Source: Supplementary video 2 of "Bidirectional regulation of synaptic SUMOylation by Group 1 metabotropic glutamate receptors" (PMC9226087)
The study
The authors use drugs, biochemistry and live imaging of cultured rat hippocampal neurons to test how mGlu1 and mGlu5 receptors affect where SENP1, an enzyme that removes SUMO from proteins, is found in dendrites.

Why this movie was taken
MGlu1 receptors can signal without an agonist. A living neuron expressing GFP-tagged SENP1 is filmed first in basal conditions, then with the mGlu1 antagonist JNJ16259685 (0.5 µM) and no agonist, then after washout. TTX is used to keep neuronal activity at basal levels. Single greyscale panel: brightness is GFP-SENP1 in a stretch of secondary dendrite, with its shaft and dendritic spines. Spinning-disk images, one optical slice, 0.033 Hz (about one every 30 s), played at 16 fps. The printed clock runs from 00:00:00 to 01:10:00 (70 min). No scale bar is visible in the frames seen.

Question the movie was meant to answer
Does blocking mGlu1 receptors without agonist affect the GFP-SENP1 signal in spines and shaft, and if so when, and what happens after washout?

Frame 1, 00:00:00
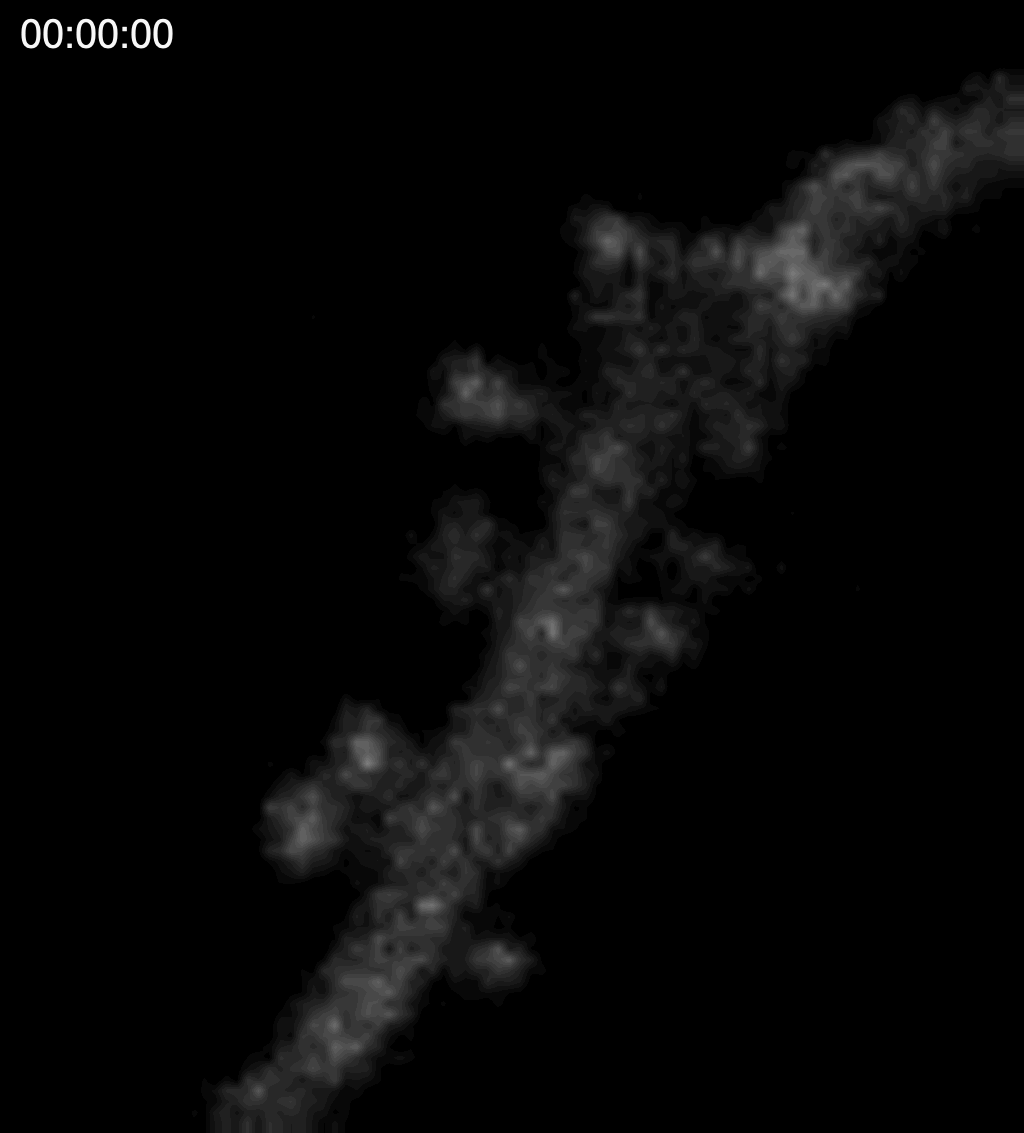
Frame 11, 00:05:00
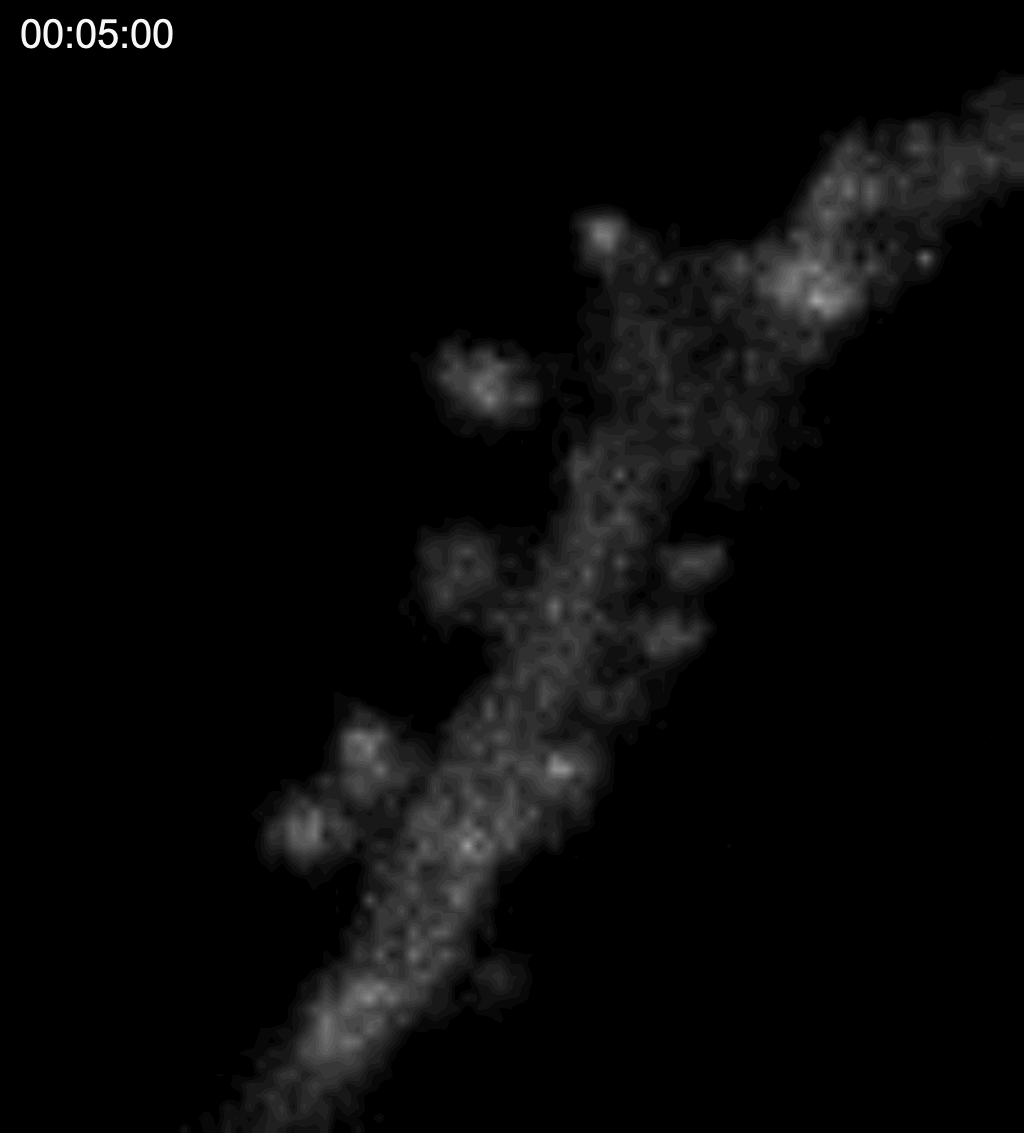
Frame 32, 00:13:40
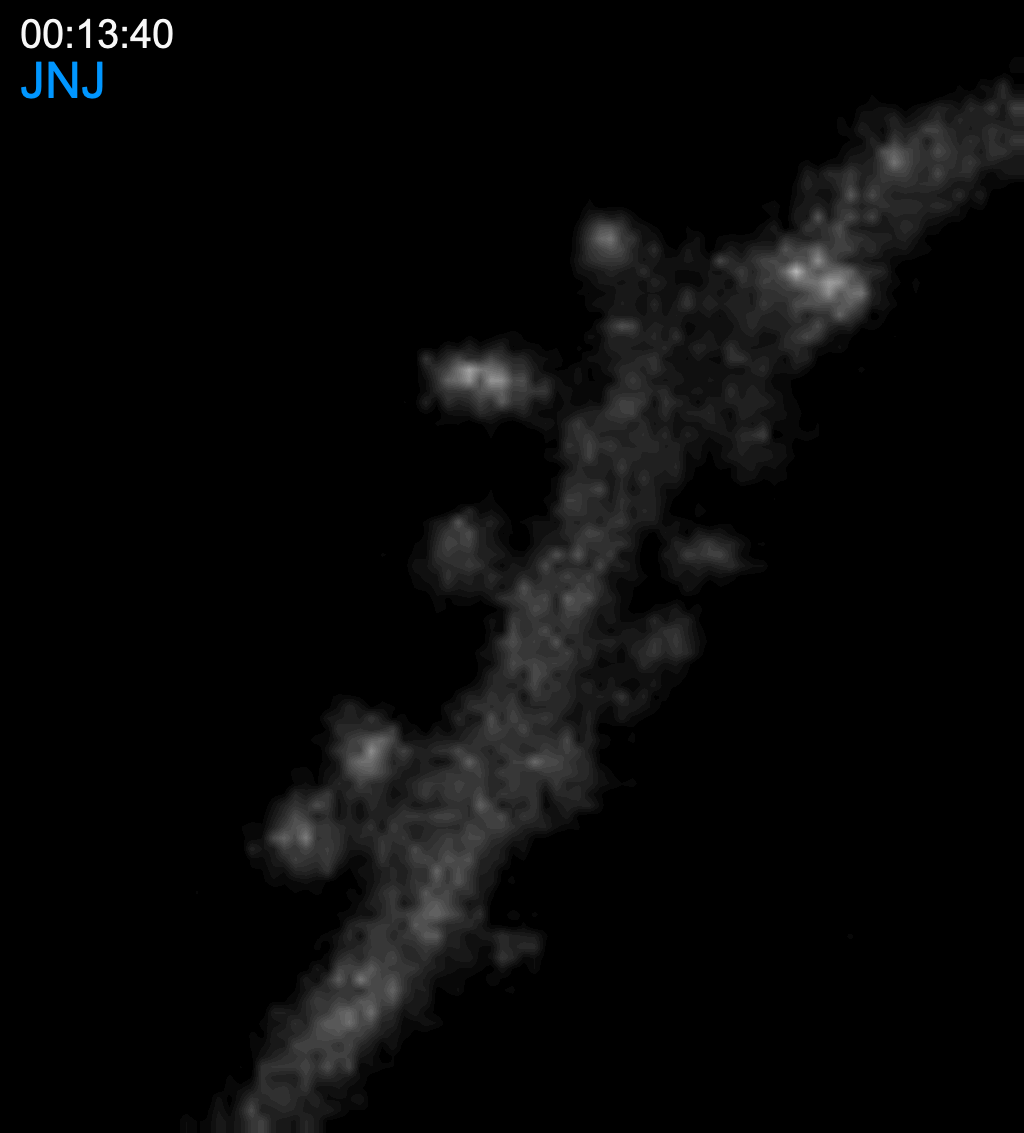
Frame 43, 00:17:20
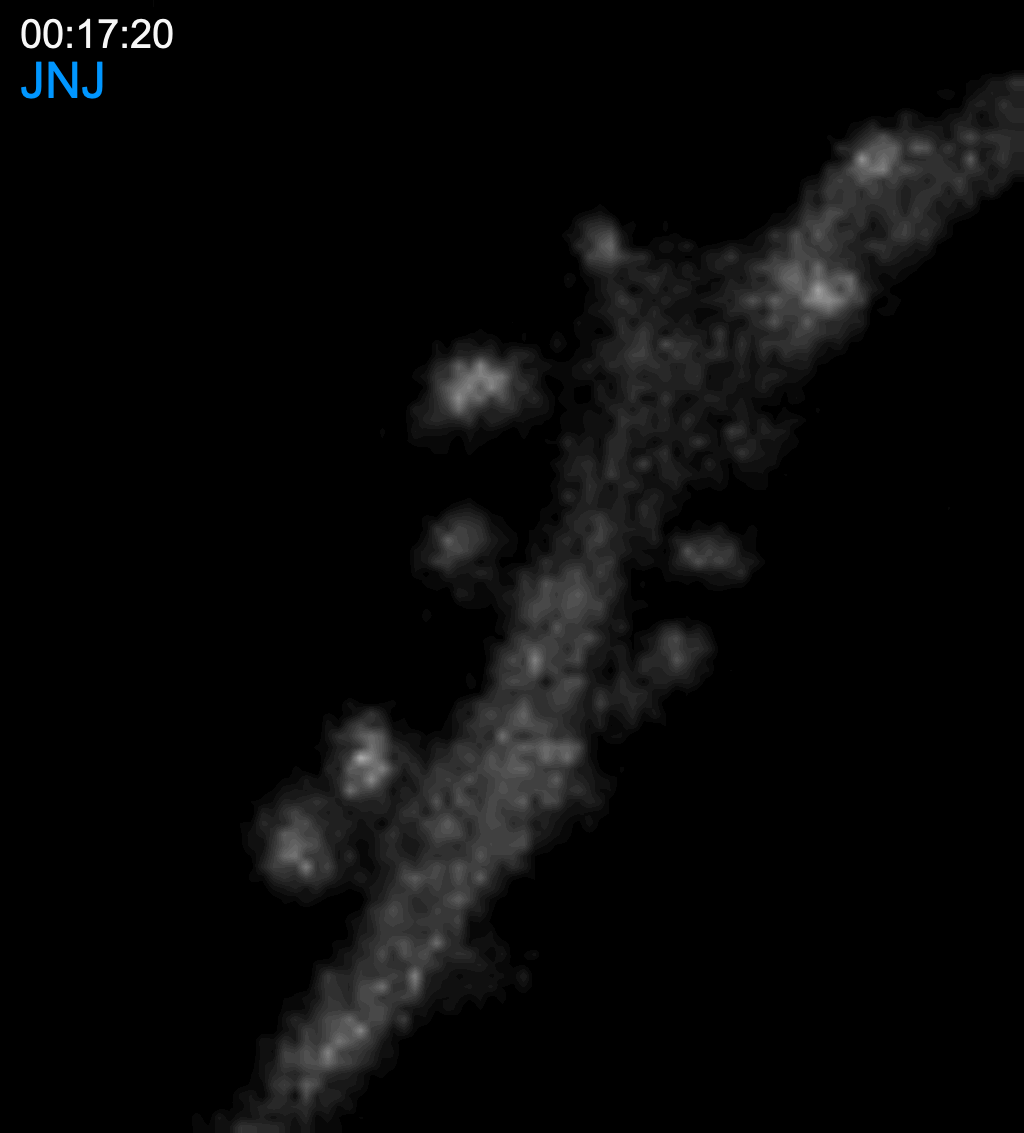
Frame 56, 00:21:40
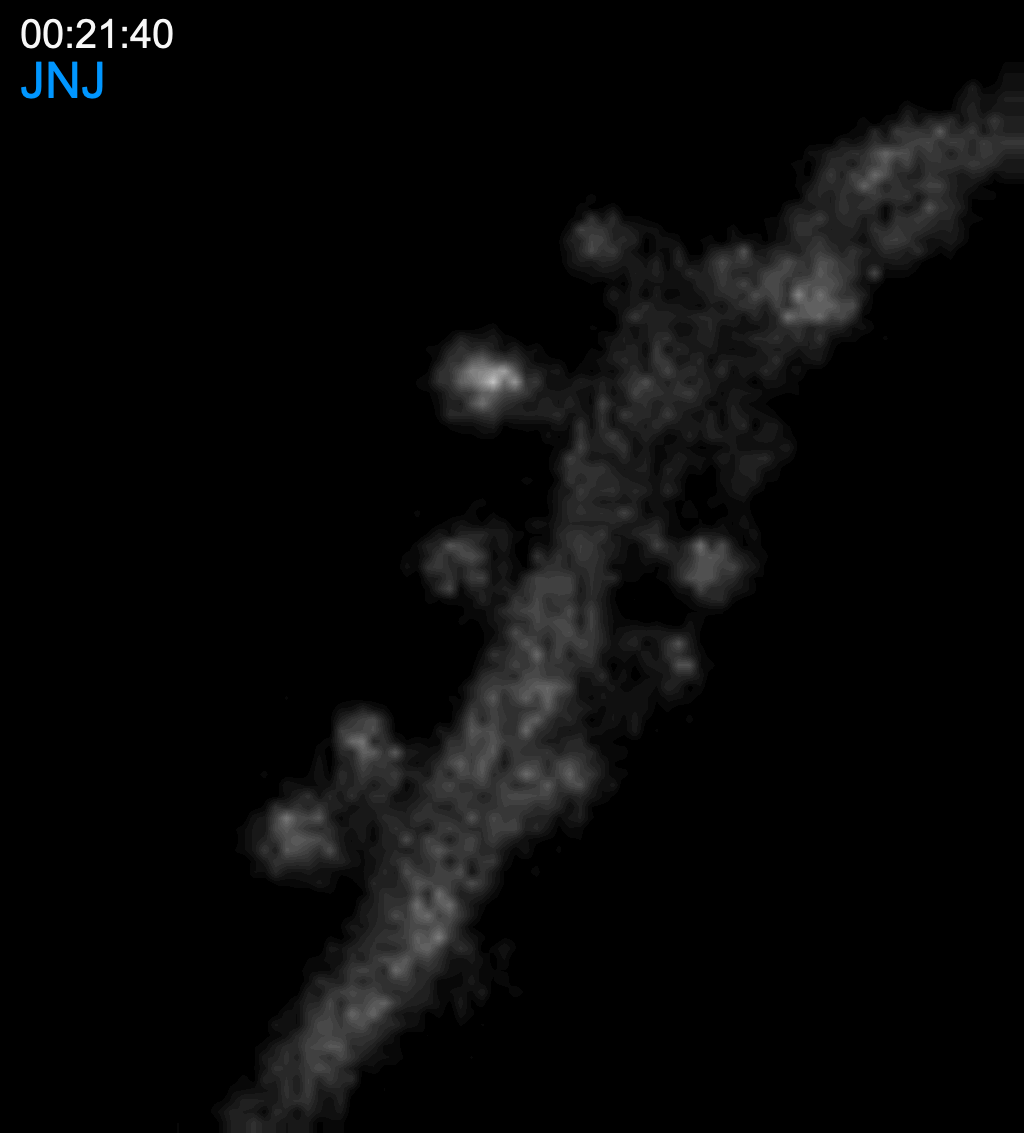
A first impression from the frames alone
Spine SENP1 signal rises above shaft signal during antagonist alone and does not reverse in washout. Seen: the large left-flank head, the upper mid-right head and the lower head of the lower-left pair become brighter than the shaft, although spines and shaft were about equal at the start. The earlier measurements put the spine-to-shaft ratio at about 0.95 basally, 1.3 by 00:38:00 to 00:42:00 and near 1.6 at the end. The shaft kept its average signal until about 00:49:00, so the early rise is a gain in spines. The upper mid-right head is the only strong head that later falls, and it starts falling before washout. Inference: agonist-independent mGlu1 signalling may normally limit SENP1 in spines. Slow head growth, a trend already present before the drug (the large left-flank head gained about a fifth), or a rise of heads into the slice would look similar. The late ratio is inflated because parts of the shaft weaken.

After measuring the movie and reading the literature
SENP1 slowly builds up in some spines
While a glutamate receptor called mGlu1 is blocked without any stimulus, a SUMO-removing enzyme becomes clearly brighter in 3 of 10 dendritic spines of one filmed neuron and stays brighter for 15 minutes after washout; the paper already plots this result from 30 spines.

In this one dendrite, 3 of 10 spines become clearly richer in GFP-SENP1, the enzyme that strips SUMO from proteins, while mGlu1 is blocked with no agonist. The first reader saw these heads correctly. The large left head roughly doubles, the upper right head nearly triples by its peak at 47 minutes, and the lower-left head gains about half; the shaft stays level until about 49 minutes. None returns to baseline in the 15-minute washout, and the upper right head falls before the drug is removed. Peak brightness rises with little change in fitted width, which argues against simple in-plane head growth.

The claim does not extend to this dendrite's spines as a group. Over all ten, the late-drug median is 1.08 and the shift is not significant (p = 0.34 to 0.49); six are up, three of them slightly, one is flat and three fade. The large head was brightening at the same rate before the drug, so only two of the three steepen after it. There is no volume marker, z-stack or vehicle movie, so cause cannot be tested here. Spines in both other measured movies also rise before the labelled drug period.

The drug claim therefore rests on the source paper, which already makes it. The text cites this video for a slow spine increase and a shaft decrease. Fig. 2 shows this dendrite and plots 30 spines at 1.092 late in drug and 1.094 in washout. The vehicle control that the reader wanted is Supplementary Fig. 1, with 20 spines flat for 70 minutes.

Some of the paper's own data do not strengthen the claim. With JNJ alone, endogenous SENP1 in synaptosomes is 1.33 +/- 0.21 and not significant, which neither confirms nor excludes a small rise. Supplementary Fig. 5 puts 69 JNJ-only spines at 0.988 after 20 to 25 minutes, where Fig. 2b reads about 1.05; preincubation in JNJ may explain the gap. Blocking mGlu1 also removes the action of residual glutamate, so 'agonist-independent' stays an inference.

I put real redistribution under mGlu1 block at about 50% as the main cause in this movie, spine and focus drift with selection at about 30%, and growth, display effects and other causes at the rest. The nearest paper I opened besides the source, a review of persistent group I mGlu activity, gives only the general premise. What is left as new is the uneven response between spines, which single-slice drift explains equally well.

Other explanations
1. Spontaneous change of individual spines and drift through one optical slice, with the brightening heads chosen (about 30% as main cause). For: 3 of 10 spines fade, one from the first minutes (-9.4 %/min); large head already rising; no significant ten-spine shift; pre-drug rises in 2 of 2 measured movies. Against: vehicle means flat in the paper (20 spines); sharp onset in the upper right head.

2. Head enlargement (10%). For: no volume marker; growth in z invisible; small widening of the upper right and transiently the lower-left head. Against: amplitude rises far more than fitted width.

3. Block of residual ambient glutamate rather than constitutive activity: not separable from the best explanation, inside its 50% (perhaps a third). TTX does not stop spontaneous release (established knowledge); no test in the movie.

4. Display scaling, clipping or bleaching (5%). Against: shaft flat while heads rise in the same frames; no saturation. Clipping exaggerates change in dim spines.
The last 5% is other causes, such as continuing viral expression of GFP-SENP1.

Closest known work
PMC9226087 (source, opened and read): same movie, same rise and lack of reversal, 30 spines plus vehicle control. Left over: the spine-to-spine spread (6 up, 1 flat, 3 down of 10) and the fitted widths, neither shown there; both are descriptive.
PMC5735635 (review, opened, passages read): group I mGlu receptors, including in hippocampus, can show constitutive and persistent activity. Same general premise; the passages read do not treat SENP1 or SUMO.
PMC3303306 and PMC5823917 (not opened, abstract openings only): SUMO machinery at synapses in development; mGlu-linked FMRP sumoylation. Neither abstract concerns mGlu1 block and SENP1.
The authors' earlier mGlu5/SENP1 and Ubc9 papers (source refs 16 and 7) did not come up in searches 26, 27, 31, 33.

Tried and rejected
Saturation, frame repeats and lateral drift as causes: absent or too small. Half-maximum area as a head-size measure: fails for spines merged with shaft, replaced by Gaussian fits; the mid-left fit is unstable and not used. A single removed grey pedestal to reconcile these heads with the paper's 9%: would need 200-560 grey levels, different for each head. Simple left-right slice tilt: rising heads lie on both flanks. A group rise of all spines in this movie: tested at three ROI sizes, not significant. Slope changes in the three fading spines are positive only because they faded fast before drug, so not counted as drug effects. Judging washout from one movie: the DHPG example's spines do not reverse (1.57 to 1.70) although the paper's mean does. A check ended in a script error after printing window means; slopes redone in a check.

